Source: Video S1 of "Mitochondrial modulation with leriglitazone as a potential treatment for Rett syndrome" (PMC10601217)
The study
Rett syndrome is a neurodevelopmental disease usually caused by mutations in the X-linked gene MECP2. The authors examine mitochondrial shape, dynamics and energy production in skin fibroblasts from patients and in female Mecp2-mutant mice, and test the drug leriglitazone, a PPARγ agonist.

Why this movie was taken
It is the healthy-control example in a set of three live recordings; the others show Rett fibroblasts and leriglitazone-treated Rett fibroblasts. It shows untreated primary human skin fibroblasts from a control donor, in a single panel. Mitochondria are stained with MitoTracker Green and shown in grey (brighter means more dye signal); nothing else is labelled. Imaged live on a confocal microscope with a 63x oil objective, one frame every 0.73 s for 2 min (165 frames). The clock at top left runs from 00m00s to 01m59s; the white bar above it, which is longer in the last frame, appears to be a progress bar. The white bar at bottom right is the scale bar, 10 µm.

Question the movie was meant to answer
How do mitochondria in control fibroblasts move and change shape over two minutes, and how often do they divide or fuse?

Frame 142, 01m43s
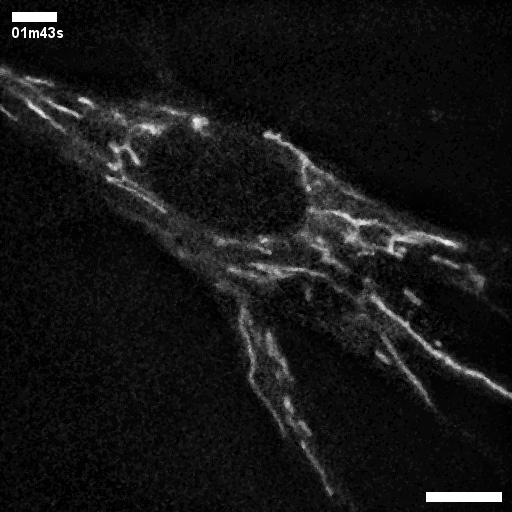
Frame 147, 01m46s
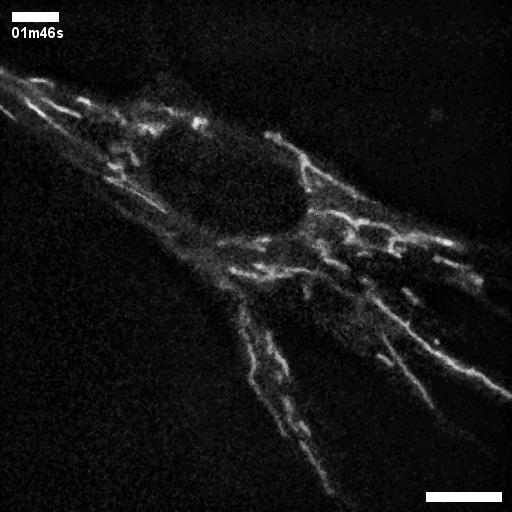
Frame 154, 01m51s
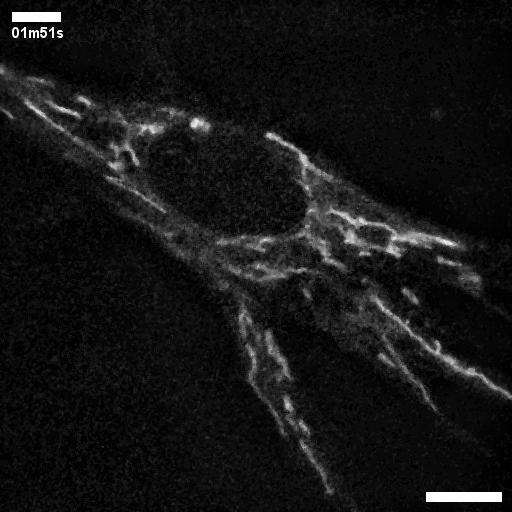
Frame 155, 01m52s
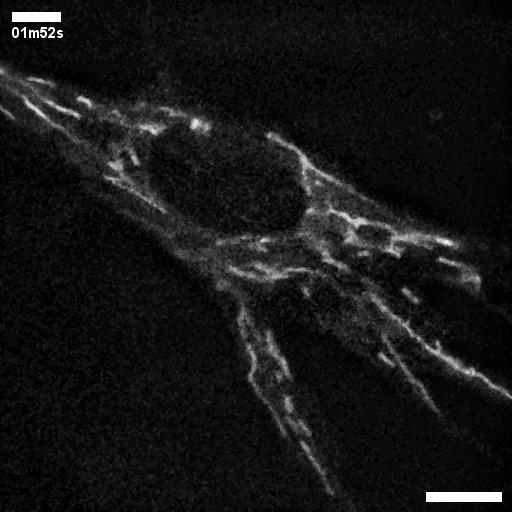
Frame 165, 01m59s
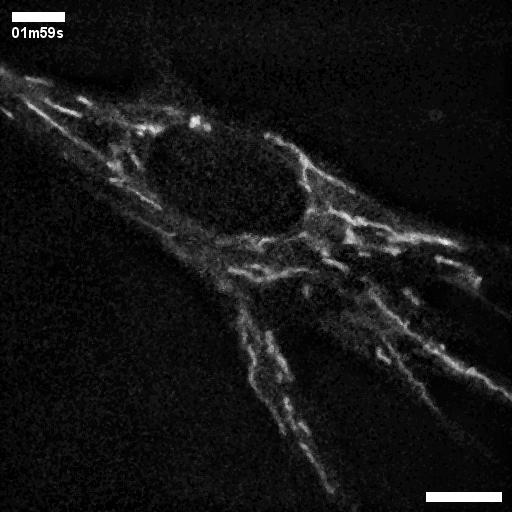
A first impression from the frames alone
A long-free tubule end becomes continuous with the cluster and stays so to the end: the longest-lasting fusion candidate. Seen in frames: this shaft runs into the cluster in the early frames, then shows a free upturned tip from about 35 s. The tip is still clear at frames 90-108 and largely separate at frames 141-142, apart from an ambiguous moment at 52 s. By frame 146 (about 105 s) the shaft bends down into the bracket-shaped cluster piece. It looks continuous with it in every later sheet frame (147, 150, 154, 155, 160, 165), including displaced frames 154 and 165. With the descending side branch and lower strand it then encloses a small polygon. The earlier notes name the brief 109-111 s contact as the best fusion candidate, but this join lasts about 14 s and survives the depth shift. Inference: contact, free end and contact again could be division followed by re-fusion of the same partners, or a tip sliding over and off its neighbour. Dye continuity in one plane cannot separate these.

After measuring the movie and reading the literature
Mitochondrial link visible throughout; a side tip retracted
In one healthy skin cell, what looked like two mitochondrial tubules joining late in the movie is a dim linking strand that is detectable in all 165 frames and stands out only after a brighter tip beside it has shrunk back.

The first reader saw a mitochondrial shaft with a free upturned end that, from frame 146 (about 105 s), appeared to bend into a neighbouring cluster and stay joined, and offered it as the longest-lasting fusion candidate. What cannot be tested comes first: one dye in one plane cannot show matrix continuity, and a break below resolution would be invisible. This is one site in one cell.

The free tip is real. It appears at about frame 49, shortens at frame 85 and has left x=386 by about frame 130. The late continuity is real too. What fails is "becomes". A dimmer strand just below the tip already runs to the cluster while the tip is free. Its weakest point stays above null corridors in 165 of 165 frames after averaging and above local background in 165 of 165 single frames. As a separate ridge it is found in 33 of 33 five-frame averages at x=388 and 390. Nearer the shaft it is found in only 25-28 of 33, because tip and strand merge in most of frames 51-105. In the 40 frames before the claimed join it is resolved there too, in 7 or 8 of 8 windows. It is not blur from the tip: the lower side is brighter than the mirror position in 20 of 20 tests. A real separation is detectable: in the Rett movie one junction falls from 70 to 18.

Some measurements go the other way. The strand is always dimmer than its ends. It dims early, from 166 to 122, and brightens by about 20% after frame 146 while shaft, cluster and whole foreground do not. A general refocus therefore does not explain the rise; local thickening, tilt or overlap might, and I cannot choose.

The best account is that no new fusion is needed (about 85%): a side branch or an overlapping tubule end withdrew and left an existing link conspicuous. The brief frame 109-111 contact shows the same level (89) as the surrounding frames, so it needs no fusion either.

The source paper gives only summary fission:fusion ratios from automated counting; Fig. 3 and supplement page 1 add nothing on this. False branch points from optical overlay and tubules that extend, retract or thicken are in print. Whether Mitometer would miscount this site is inference. The finding is ordinary.

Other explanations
(1) Division then re-fusion of the same partners at about 105 s. For: strand dims 166 to 122 by f15-30 and recovers to 124 at f146-165; the late rise is local. Against: never at background in 165/165 frames, and resolved as a ridge in the 40 frames before. A hidden sub-resolution break remains possible. About 8%.
(2) A tip slides over and off its neighbour. Fits the early bright-to-dim step; it is the overlap version of the best explanation and needs no fusion.
(3) General refocus. Tested and not supported: reference structures do not brighten. Local tilt into the plane is untested.
(4) Tip blur mimicking a strand. Tested and rejected, 20/20.
(5) Noise, drift, bleaching. Rejected.

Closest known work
Nearest: PMC3486901 (opened in passages): confocal slices give false-positive branch points by overlay along the optical path. Same caution; differs in being about static branch counts rather than one timed event.
PMC7478960 (opened in passages): dynamic tubulation, thin tubules rapidly extended and retracted by KIF5B. Same: a tip appears and withdraws; differs: no motor or ER data here, and our tip is not shown to be thin.
PMC10215794 (opened in passages): review of extensions, including bridges that quickly thicken. Similar to the late local brightening; differs in that this bridge is detectable from the start.
PMC3359327 (opened in passages): fission-then-fusion is the commonest sequence in HeLa and MEF cells; this is the first reader's reading, not supported here.
PMC7773280 (opened in passages): thresholding can join closely spaced structures and give false events.
What is left as new: nothing beyond this one example.

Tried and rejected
A shortest path free to follow tip or strand mixed the two; replaced by a strand corridor. The first tip tracker jumped; replaced by fixed columns, whose late runs at x=378 and x=382 (f146-155) are probably the strand moving up, not the tip. In a check the interior null itself rose to about 85 near frame 133, because faint haze entered the polygon, so its margin there is small (threshold 72, lowest strand value 76.8). FWHM values are contaminated by the side branch and not used. The transient detector in three movies mostly returned whole moving tubules and gave no rate. General refocus as the cause of late brightening was dropped after a check. First crops were centred too low. The Video S2 control used a similar but not identical path rule and is one case.

